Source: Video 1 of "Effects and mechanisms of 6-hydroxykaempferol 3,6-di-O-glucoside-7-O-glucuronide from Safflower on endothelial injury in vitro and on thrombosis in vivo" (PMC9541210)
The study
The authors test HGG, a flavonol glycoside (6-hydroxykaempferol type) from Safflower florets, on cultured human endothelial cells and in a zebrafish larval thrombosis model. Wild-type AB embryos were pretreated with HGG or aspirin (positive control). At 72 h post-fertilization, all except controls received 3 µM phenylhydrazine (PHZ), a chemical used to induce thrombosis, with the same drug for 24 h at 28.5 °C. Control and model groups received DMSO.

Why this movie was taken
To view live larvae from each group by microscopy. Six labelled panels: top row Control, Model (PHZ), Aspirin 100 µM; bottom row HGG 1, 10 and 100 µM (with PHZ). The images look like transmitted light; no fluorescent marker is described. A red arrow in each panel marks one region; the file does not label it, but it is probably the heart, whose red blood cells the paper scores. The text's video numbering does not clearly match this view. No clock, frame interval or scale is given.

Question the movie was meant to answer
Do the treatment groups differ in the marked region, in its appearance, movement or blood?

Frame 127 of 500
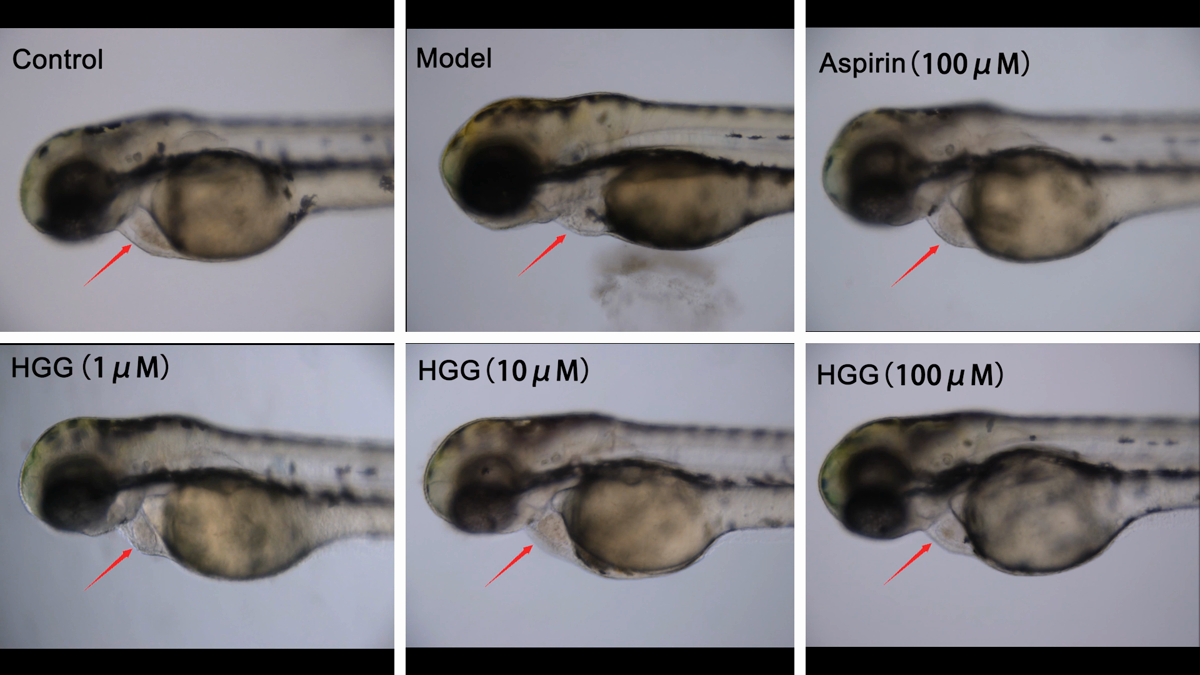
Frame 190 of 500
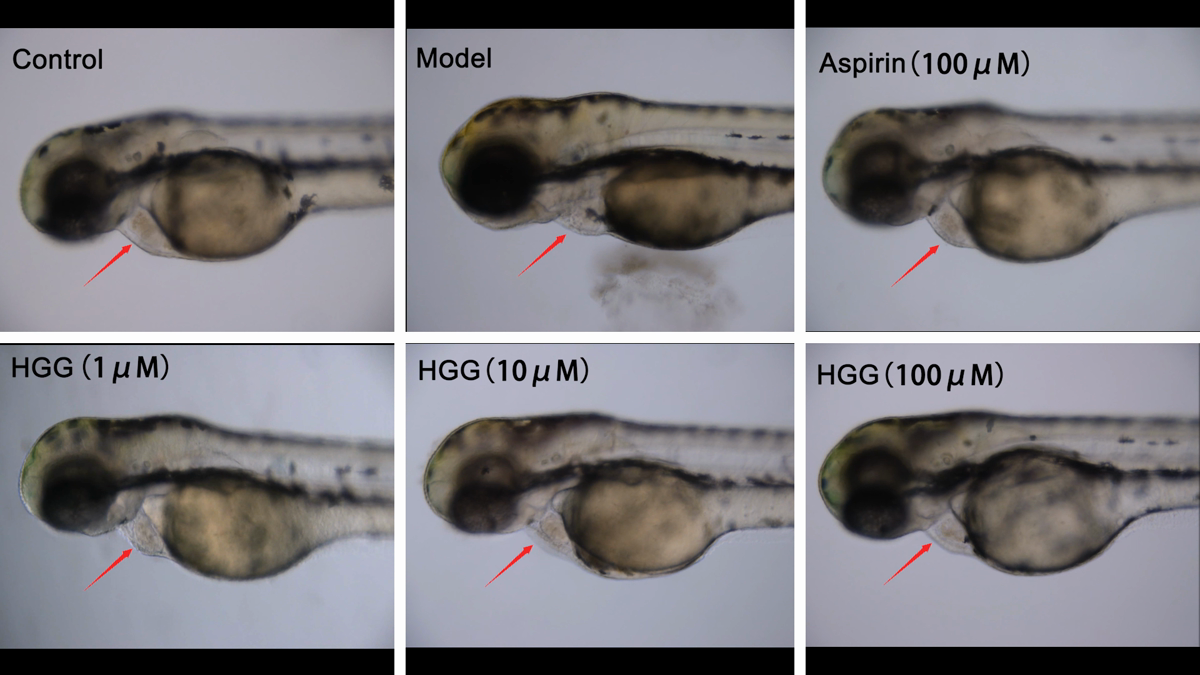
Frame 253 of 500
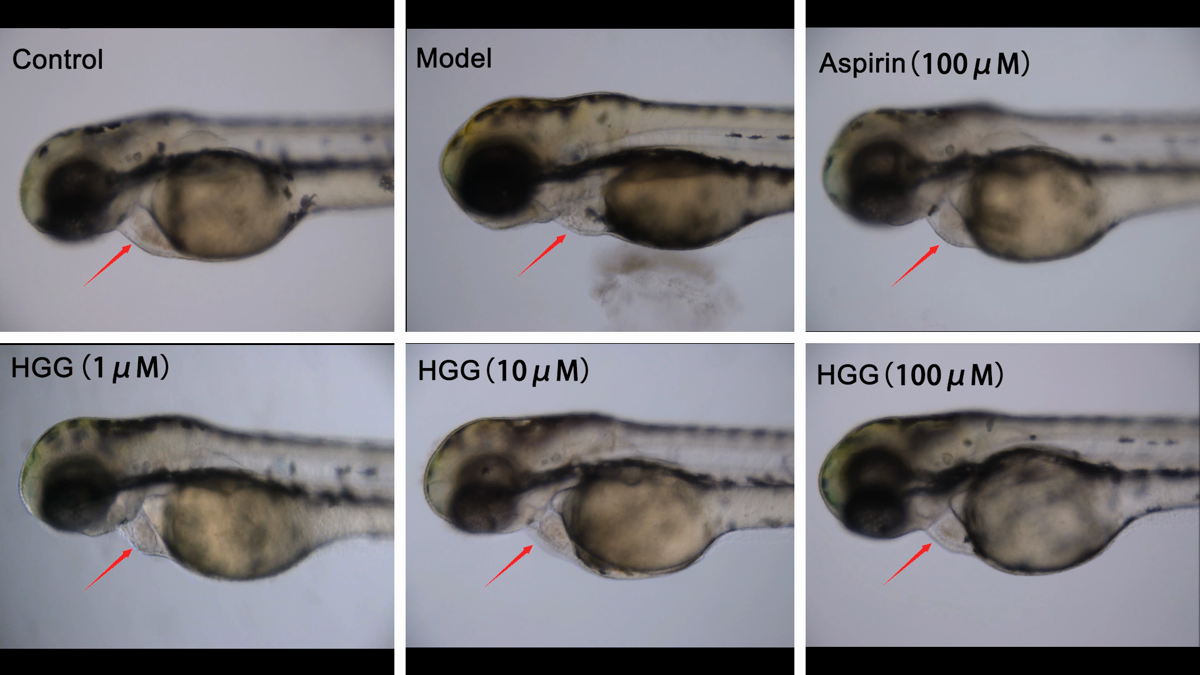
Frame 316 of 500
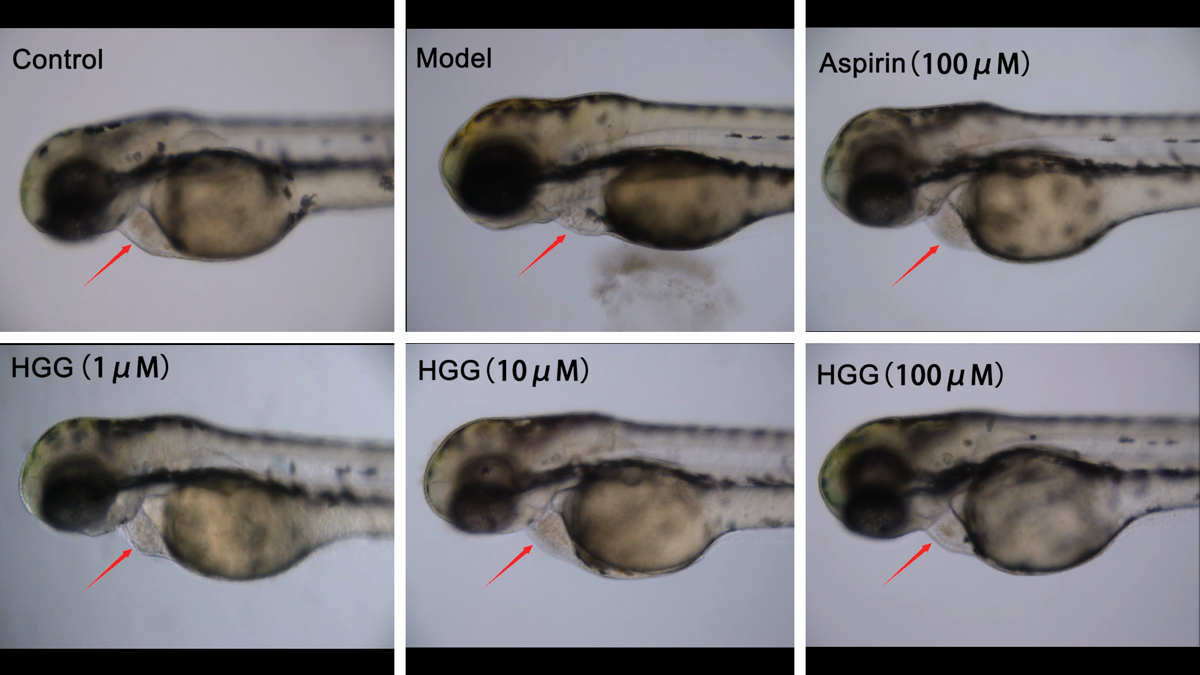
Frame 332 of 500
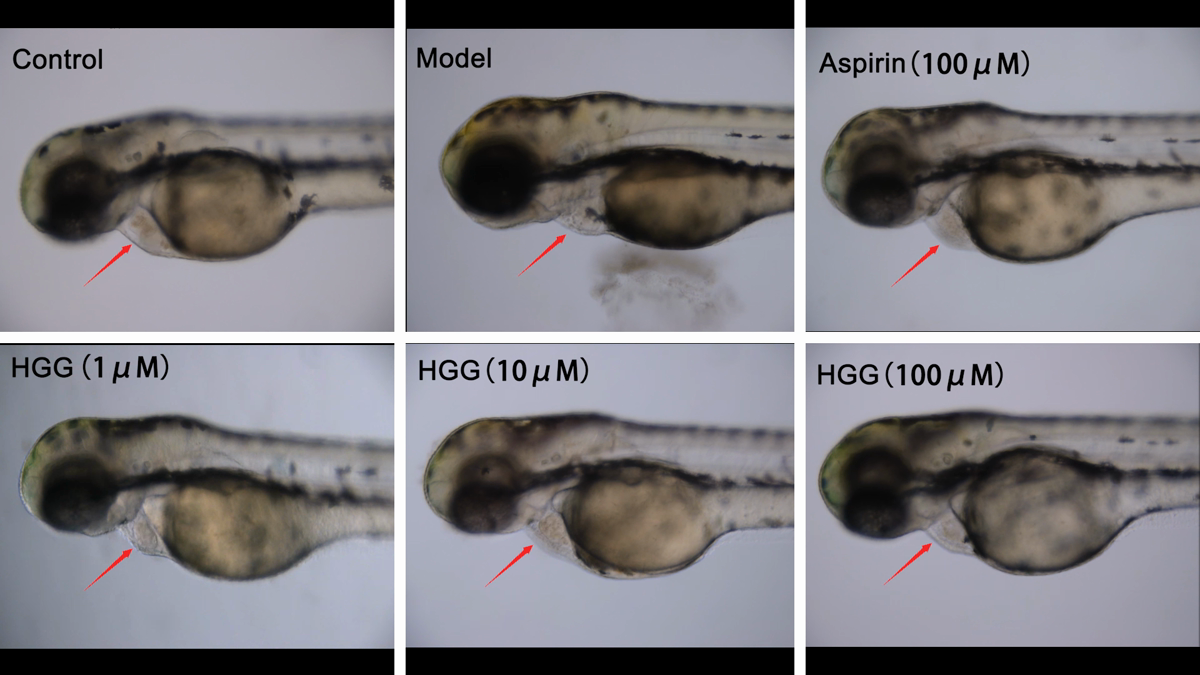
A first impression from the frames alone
Three isolated pauses, each shorter than two normal beats. Seen: contractions are usually 16 to 20 frames apart, but three gaps last about 27, 28 and 30 frames (90-117, 207-235, 375-405). The chamber stays relaxed and filled during each gap, and rhythm then resumes at once. The other five hearts show no such gap. Inference: one impulse dropped from a steady pacemaker should give a gap of about twice the usual interval, roughly 34 to 36 frames. These gaps are nearer 1.6 times. That favours a late pacemaker firing, a pacemaker reset by an unseen early impulse, or conduction that lengthens progressively before failing, over simple dropped conduction. The cause could be HGG, PHZ, mounting or this individual. The 1 and 100 µM larvae do not pause, so a dose effect is not supported.

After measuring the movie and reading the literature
A larval fish heart briefly pauses three times
In one of six filmed zebrafish larvae the visible heart stops contracting three times, each for about 1.6 to 1.75 normal beat intervals, and then resumes at once; it looks like brief pacemaker hesitation in one animal, and no drug effect is shown.

One of six filmed larvae, the HGG 10 µM one, has a heart that pauses three times. It beats about every 17.7 frames, with gaps of 28.9, 29.9 and 31.1 frames, or 27.9, 28.1 and 30.9 by template timing. Four of the five other hearts never exceed 1.07 times their median interval. The model heart has one interval of 1.26 times, near a body movement. The gaps are not frozen video: the panel refreshes, blood drifts, other hearts beat on, and no gap frame repeats elsewhere. Body movement does not accompany them.

The first reader's arithmetic holds in 3 of 3 gaps: all are well below two intervals, which argues against one lost impulse with fixed conduction. It does not locate the fault, because progressive delay at the sinoatrial or the atrioventricular junction would also shorten the gap.

The needed test is whether the atrium also stops. No label marks the atrium, so this was tested indirectly. A small movement precedes the main contraction by a few frames and is almost uncorrelated with it. It appears before 22 of 22 ordinary beats and in 21 of 21 normal cycles at the due time, but in 0 of 3 gaps. If that movement is atrial, which is inferred, the atrium paused too. Some measurements do not help this reading. In a slightly earlier window the movement is weak in several ordinary beats. The lower lumen, a possible atrium, looks normal until late in the gap. A first template hinted at a hidden beat, though it overlapped filling. I therefore put a pause at or above the atrium at about 70%, and atrioventricular block at about 20%.

The finer mechanism is open. The interval after each gap is slightly long (18.2, 19.1, 18.2 against 17.6), as in sinoatrial Wenckebach, but this is below the two-frame resolution and intervals do not shorten smoothly beforehand. Brief vagal or pacemaker slowing fits as well; neither was tested.

The paper plots red-cell intensity and tail flow in Figure 8, not rhythm. The nearest known work found longer sinoatrial pauses in 2.7% of 5-dpf zebrafish, and PHZ is known to slow larval hearts. What is left as new is short pauses in one treated larva. With one animal per group, no HGG-only group, and no pauses at 1 or 100 µM, no drug effect is shown. The pausing heart is also the slowest of the six, which would suit a sluggish pacemaker. The event is real but probably ordinary. Recording a labelled atrium in many larvae given HGG alone, PHZ alone or both would decide it.

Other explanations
(1) Atrioventricular block with the atrium still beating, including AV Wenckebach, about 20%. For: Wenckebach also gives gaps <2 intervals; chambers overlap, so an atrial beat could be hidden; lower lumen does not separate until t=24-25. Against: the pre-contraction movement is absent in 3 of 3 gaps. (2) Single dropped impulse with steady pacemaker and fixed conduction, about 3%: predicts 35.5 frames; 0 of 3 gaps fit. (3) Splice, freeze or duplicated frames, about 3%: content refreshes and no gap frame repeats elsewhere; removal of some frames within each gap cannot be fully excluded. (4) Body movement or focus, about 2%: eye/jaw, head, trunk and yolk motion not raised at the 3 gaps. The last ~2% is unassigned. Premature blocked atrial beat is counted under unseen reset: pre-pause beats have the larger ventral wall excursion in 2 of 3 gaps, but no extra event is seen. Cause (HGG, PHZ, DMSO, mounting, temperature, individual) is untested: n=1 per group, no HGG-only group; HGG 1 and 100 µM hearts do not pause.

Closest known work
Nearest: PMC7367351 (opened). 30 s recordings of the atrium in 381 zebrafish (CRISPR-targeted founders) at 2 and 5 dpf: sinoatrial pauses (>3 x median interval) in 10.3% and 2.7%; hcn4 mutations raise the odds. Same: isolated whole-beat pauses in live larvae near this age. Differs: longer pauses (ours, 1.6-1.75 x, would not count), atrium identified, no PHZ or HGG. Left as new: only short pauses in one PHZ + HGG larva. Others opened: PMC7219707, sinus arrest >1.5 s in 6.8% of wild-type adults; PMC9642998, sinus arrest in adult dnajb6b mutants; PMC13498993, irregular pauses scored with caffeine at 2-3 dpf; PMC2664803, terfenadine AV block and interval variability at 52 hpf; PMC8533103, camphor slows and disturbs larval rhythm; PMC6599434, PHZ lowers larval heart rate at 96 h, no pauses in the passages read; PMC12905712, human sinoatrial Wenckebach. Seen only in search results: PMC10435233, PMC7785991. One search for safflower compounds and rhythm gave nothing relevant.

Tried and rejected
Splice search by frame matching: no repeats in gaps. PCA, phase map and optical flow: zones out of phase, chamber identity still uncertain. Pre-contraction template -7 to -1: scored 0.45-0.55 in gaps but overlapped filling. Template -5 to 0: absent in gaps, but ran up to the main contraction so was not specific; replaced by windows ending 1-2 frames earlier, uncorrelated with the main contraction (r 0.06-0.13). Divergence map: walls separate from normal at t~9-12, gradually, so onset time is not sharp; lower lumen does not separate. Body-movement trigger: none. Fixed grouping of beats: 6 then 9 intervals between gap starts. Tail pulse of Video2 as independent check: different period, unusable.

